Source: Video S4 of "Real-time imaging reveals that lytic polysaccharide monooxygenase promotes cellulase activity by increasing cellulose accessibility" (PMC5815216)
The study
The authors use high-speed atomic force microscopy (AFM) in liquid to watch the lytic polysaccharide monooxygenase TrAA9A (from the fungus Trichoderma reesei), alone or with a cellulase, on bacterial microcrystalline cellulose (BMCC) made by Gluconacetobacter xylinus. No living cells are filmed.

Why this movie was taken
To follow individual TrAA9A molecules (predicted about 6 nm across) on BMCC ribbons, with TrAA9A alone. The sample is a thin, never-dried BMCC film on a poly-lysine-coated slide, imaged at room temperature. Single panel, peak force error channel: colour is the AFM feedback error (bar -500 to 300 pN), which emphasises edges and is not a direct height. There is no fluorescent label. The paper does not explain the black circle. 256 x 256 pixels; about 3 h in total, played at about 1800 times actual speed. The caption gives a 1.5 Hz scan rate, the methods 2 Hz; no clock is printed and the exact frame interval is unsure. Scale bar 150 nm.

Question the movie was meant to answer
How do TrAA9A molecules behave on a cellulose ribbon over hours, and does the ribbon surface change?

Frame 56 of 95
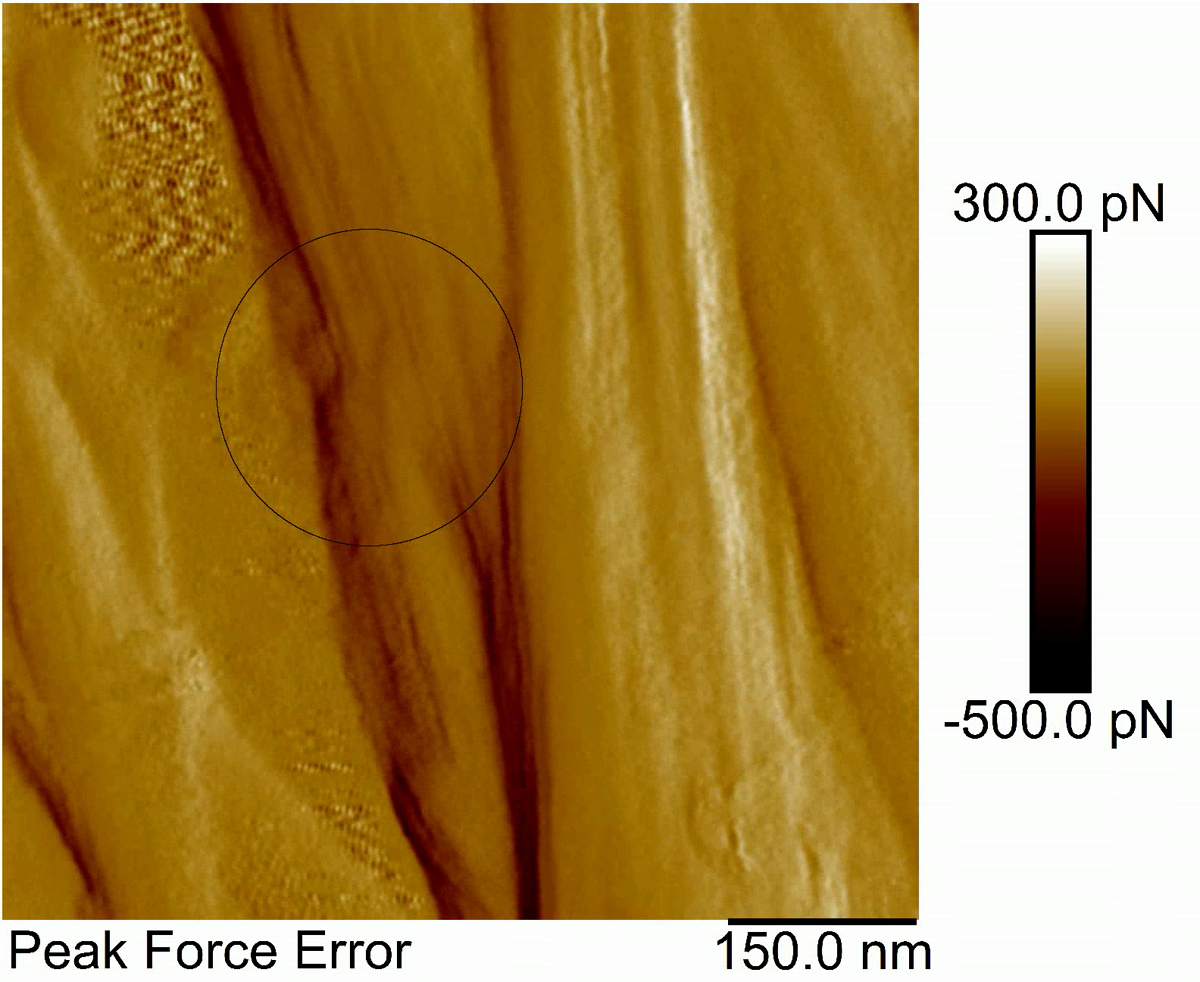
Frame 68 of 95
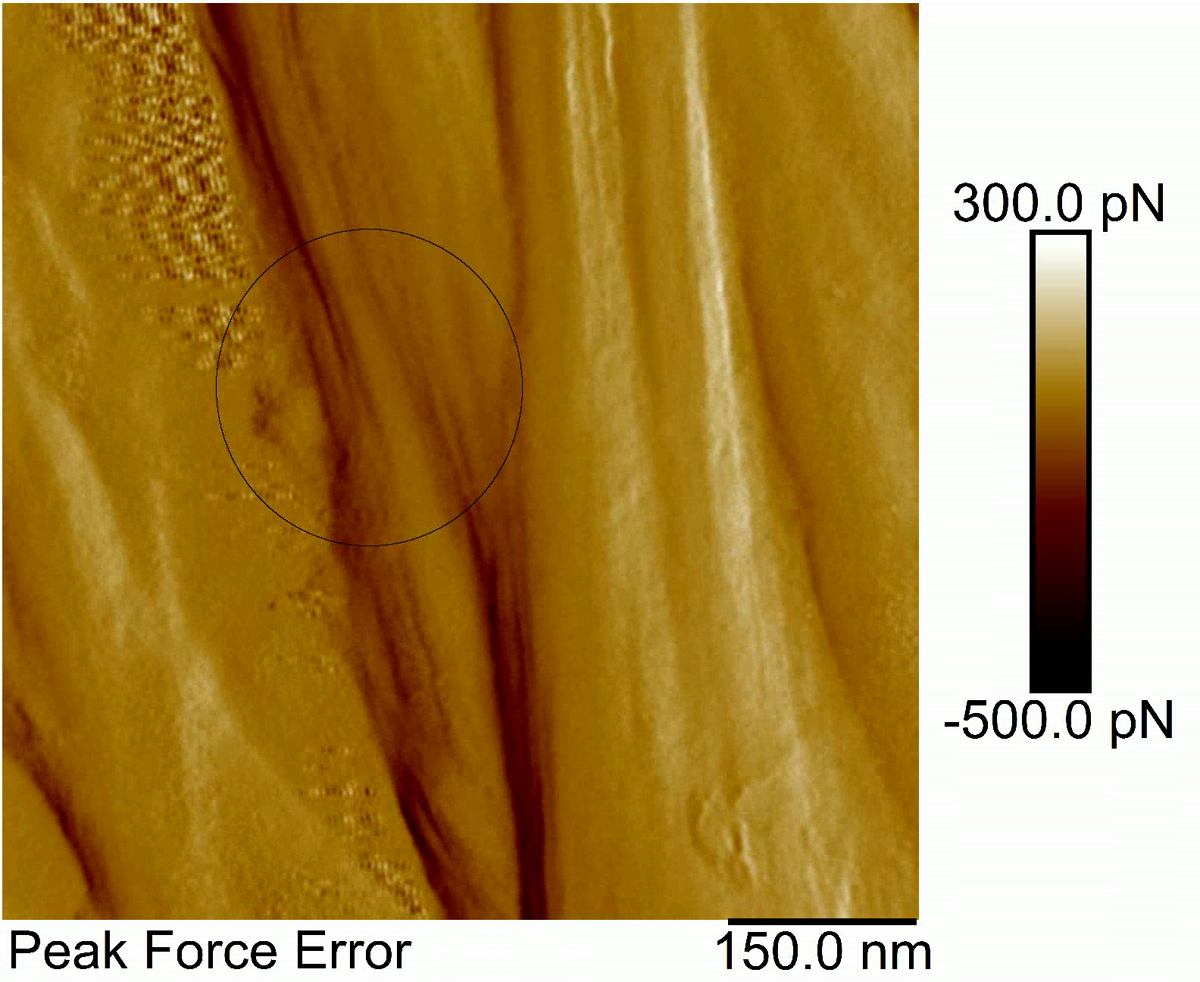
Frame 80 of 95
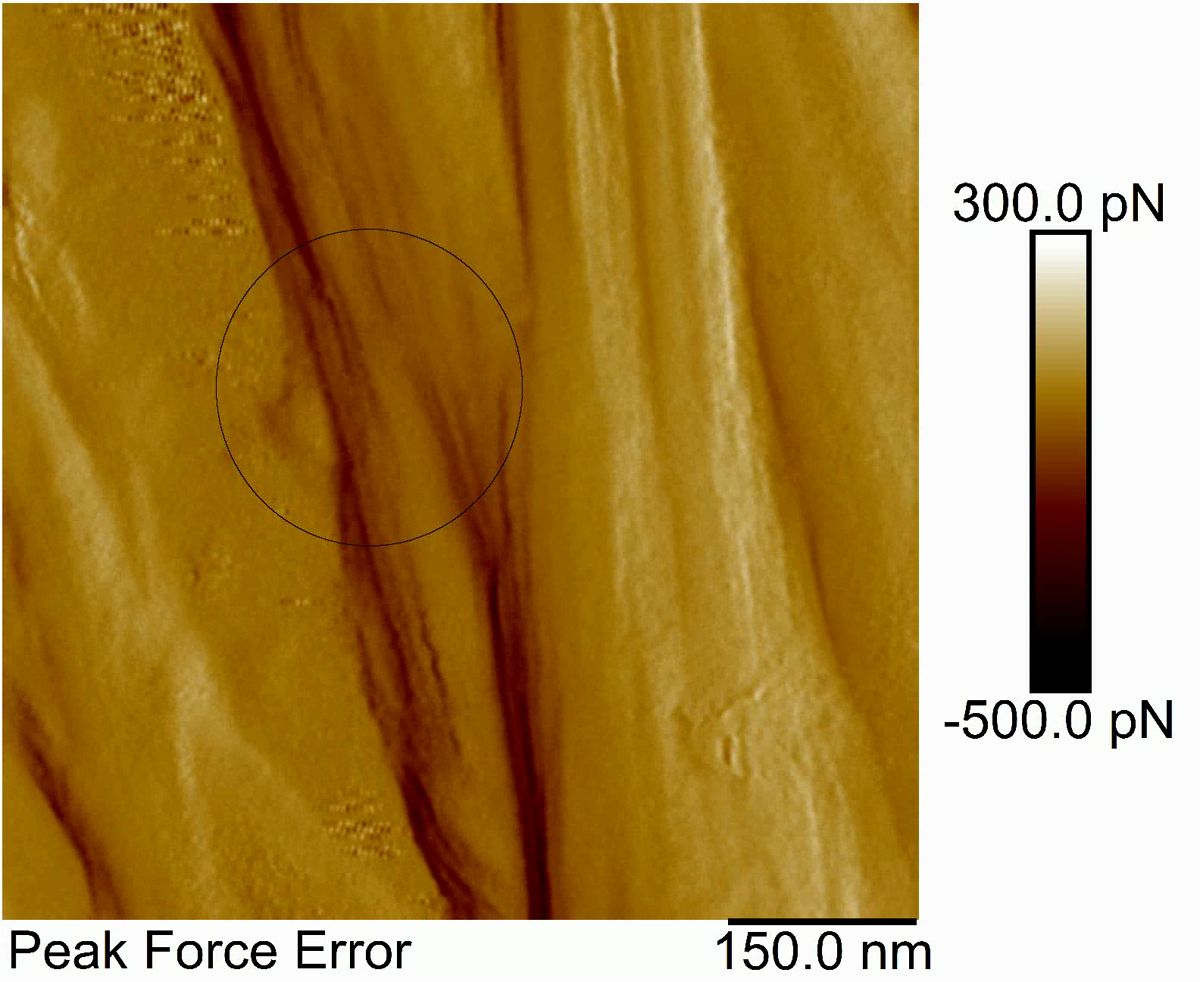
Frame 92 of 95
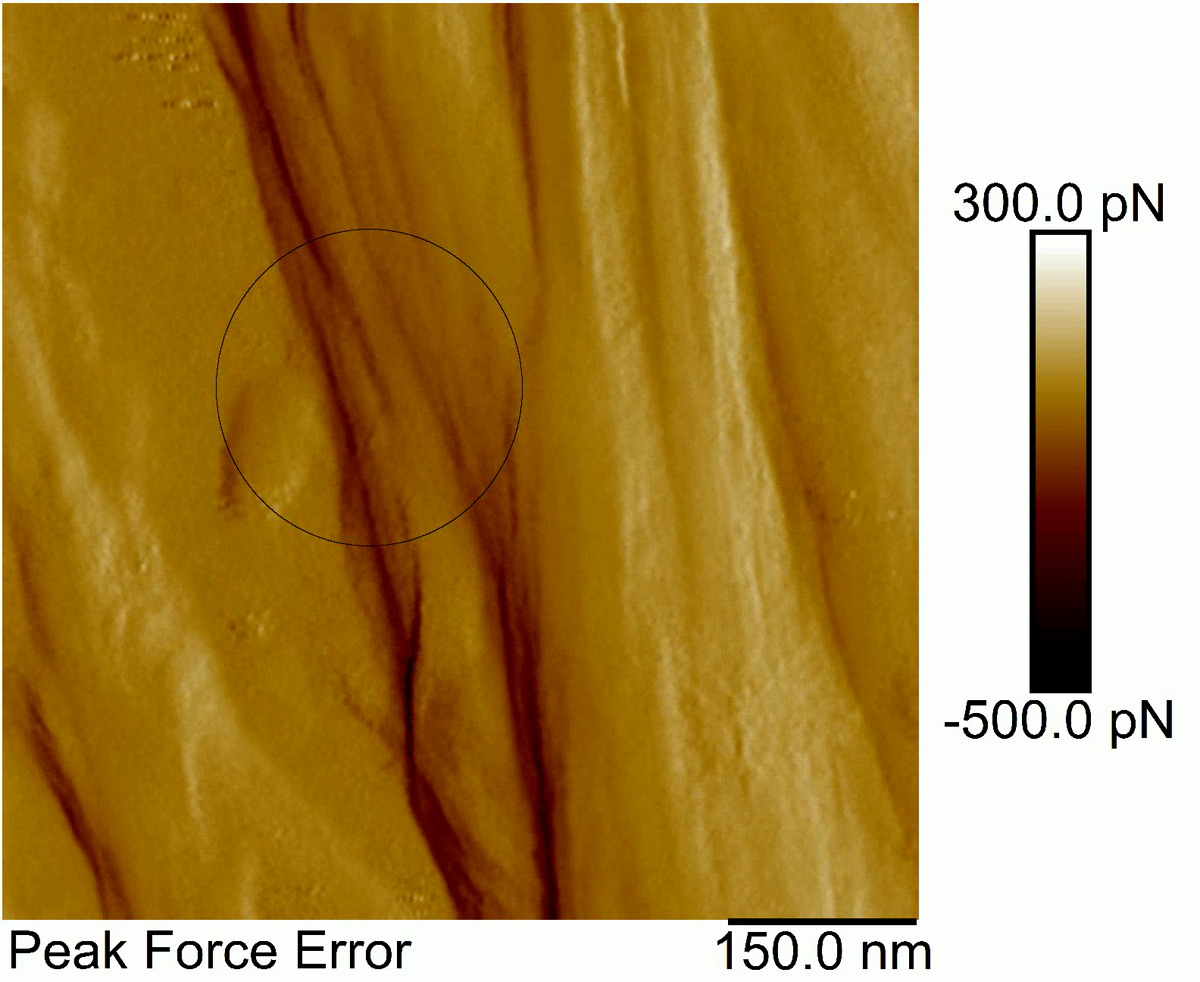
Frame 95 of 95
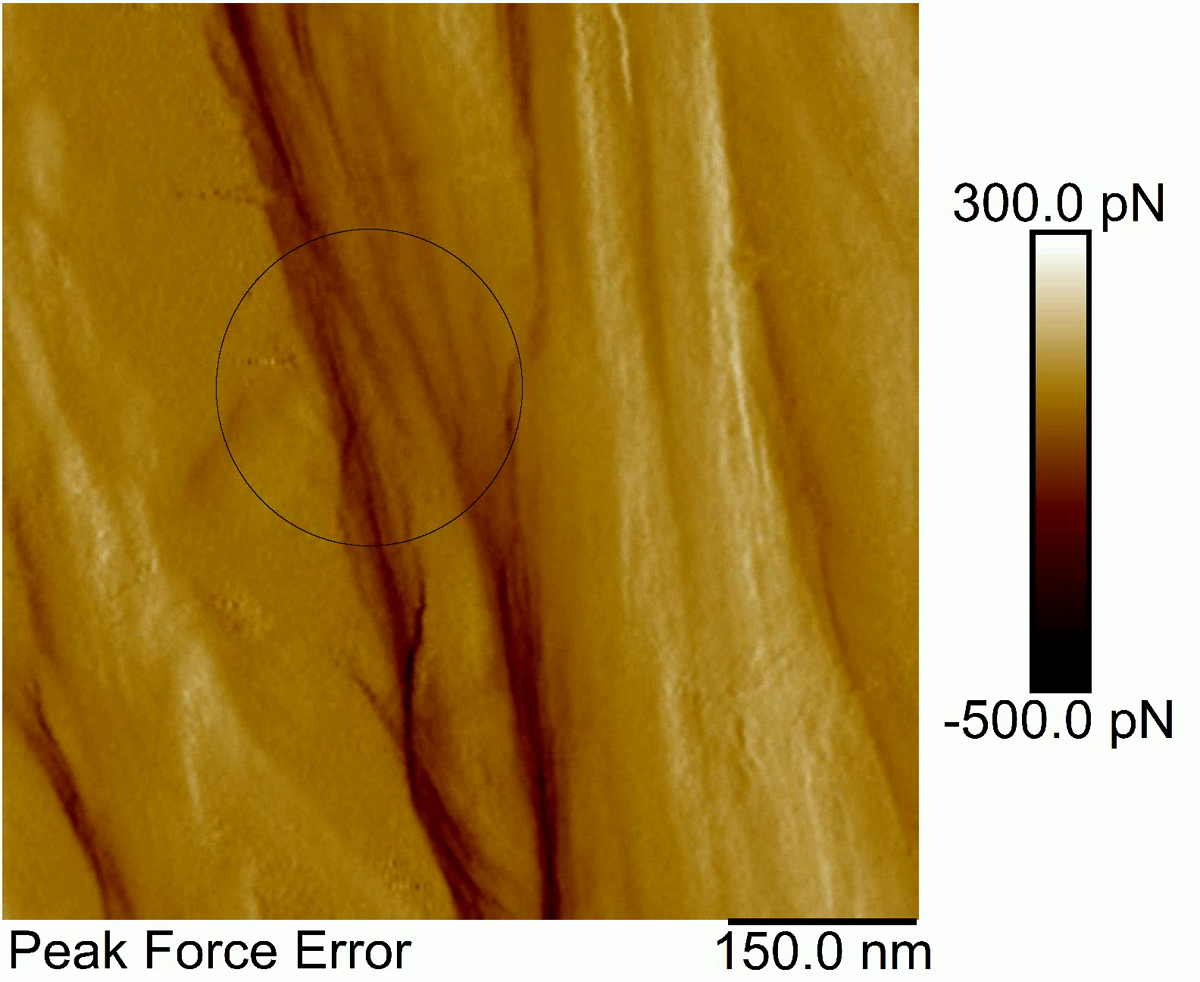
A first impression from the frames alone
Ribbon splits lengthwise after a kink straightens partway through one scan. Frames: the left cleft keeps its kink until frame 65, where one image carries the old bent shape below a horizontal break and nearly straight ridges above it. Afterwards the fork off the right-hand cleft lengthens, becomes several parallel grooves by about frame 71, and these persist to frame 95 without visible narrowing of the ribbon. Known: LPMOs of this family can cut chains in crystalline cellulose without removing much mass. Inference: microfibrils held out of line slipped and the bundle opened into thinner strands. This would expose internal surface without thinning, a possible way for an LPMO to help cellulases. The tip was crossing the kink at that moment, so it may be the trigger, and weakening by enzyme is not shown.

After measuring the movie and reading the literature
Old grooves reappear when a kink lets go
In one film of one cellulose bundle, a kink appears suddenly and later releases suddenly, and the main groove that then looks like a split mostly lies where a weaker groove already lay before the kink, so the film does not show that the enzyme split the ribbon.

The tests that would show an enzyme effect could not be run: there is no enzyme-free film, no height channel for this movie, and Fig. S2, which shows this event, cannot be displayed. What follows rests on one event in one bundle.

The sudden change is real. In frame 65 rows just above the middle of the circle already look like later frames, while rows below still look like earlier ones; the rest is unaffected. The new state lasts to frame 95. Drift is smooth, and the near-repeated frame 51 is elsewhere.

The first reader started at frame 65 and missed frame 7. In frames 2-6 the bundle is straight and grooved; at frame 7 the kink appears as suddenly as it later goes. The inner groove after release lies within about one pixel of a groove present in frames 2-6 at 5 of 6 rows; at row 98 it is four pixels off. At rows 112 and 120 it disappears at frame 7 and returns after frame 65. Grooves at rows 75 and 90 run through the event. A newly opened split predicts neither.

Several measurements go the other way. At row 128 the groove fades slowly after frame 7 and at row 135 one stays visible. Late line counts are about one above the start at rows 65, 90, 98 and 105, though row 90 gained before the release; at the six other rows they are flat or lower by the end. The bundle as a whole does not return to its first state: pre-post correlation 0.60, below pre-mid 0.69. The inner groove about doubles and the outer right-hand cleft fades, at row 112 partly before the release. So strands did rearrange; a small amount of true opening is not excluded.

After release a blob lies left of the bundle, about 70 by 110 nm by eye at frames 89-91. Video S3 is the same field (match 0.96), and Fig. 2c labels such blobs as individual enzyme molecules, although the paper predicts 6 nm. Loose material or a displaced strand is a plausible alternative for Fig. 3, but the left-hand lobe of the first frames is still there just after frame 7, so its path is not established.

Tip-moved, LPMO-loosened fibrils are known (PMC5638905). Enzyme weakening and the tip as trigger both remain untested. The observation stands in part; the splitting interpretation is not supported.

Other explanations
(1) Lengthwise splitting by TrAA9A, about 10%. For: enzyme present, inner groove doubles and lasts, late counts up by about one at 4 of 10 rows. Against: groove pre-existed at 5 of 6 rows, outer cleft fades in step, no step at rows 75 and 90. Needed control absent.
(2) Strand slip in an enzyme-weakened bundle with the tip as trigger, about 20%. For: long stable period then a lasting altered state; PMC5638905 shows LPMO-loosened fibrils moved by the tip. Against: an equally sudden change already occurs at frame 7. Untested without a control.
(3) Pure imaging artefact, about 5%. Against: other rows unaffected, state persists 30 frames, drift smooth.
(4) The paper's reading that the circled feature is one TrAA9A molecule entering and leaving the ribbon: under 10%, counted within the identity question and not exclusive of the above. Against: the later blob is tens of nm across by eye. Untested: that blob and circled feature are the same object.

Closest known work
Nearest: PMC5638905 (opened in passages): real-time AFM of NcLPMO9 on cellulose nanocrystals; fibrils partly detach after long incubation in about 10-20% of 150 crystals and the loose parts are moved by the tip. Same: strands displaced under a scanning tip. Differs: nanocrystals, true detachment. Left as new here: only that a kink in a BMCC bundle appeared and released within one film (1 event).
PMC5815216 (source; opened): same field, different attribution.
PMC5223172 (opened in passages): LPMO nicks weaken kraft fibres, which come apart on mechanical dispersion; ensemble, dried samples.
PMC4276861, PMC6721207, PMC6589874: search abstracts only. Five searches found no kink release of this kind.

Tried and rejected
Scan direction from drift parity: odd 0.03±0.06, even -0.21±0.05 in frames 2-25, no difference in 26-64; inconclusive. Box-wide template correlation: pre-mid 0.69, pre-post 0.60, which goes against a simple return to the start; single-groove tracking was used as well. Jump search in Video S3: only a cluster of late frames (119-134), no isolated event. Dark slit low in the bundle from frame 87: separate sudden change. First registration script failed, rerun in a check.

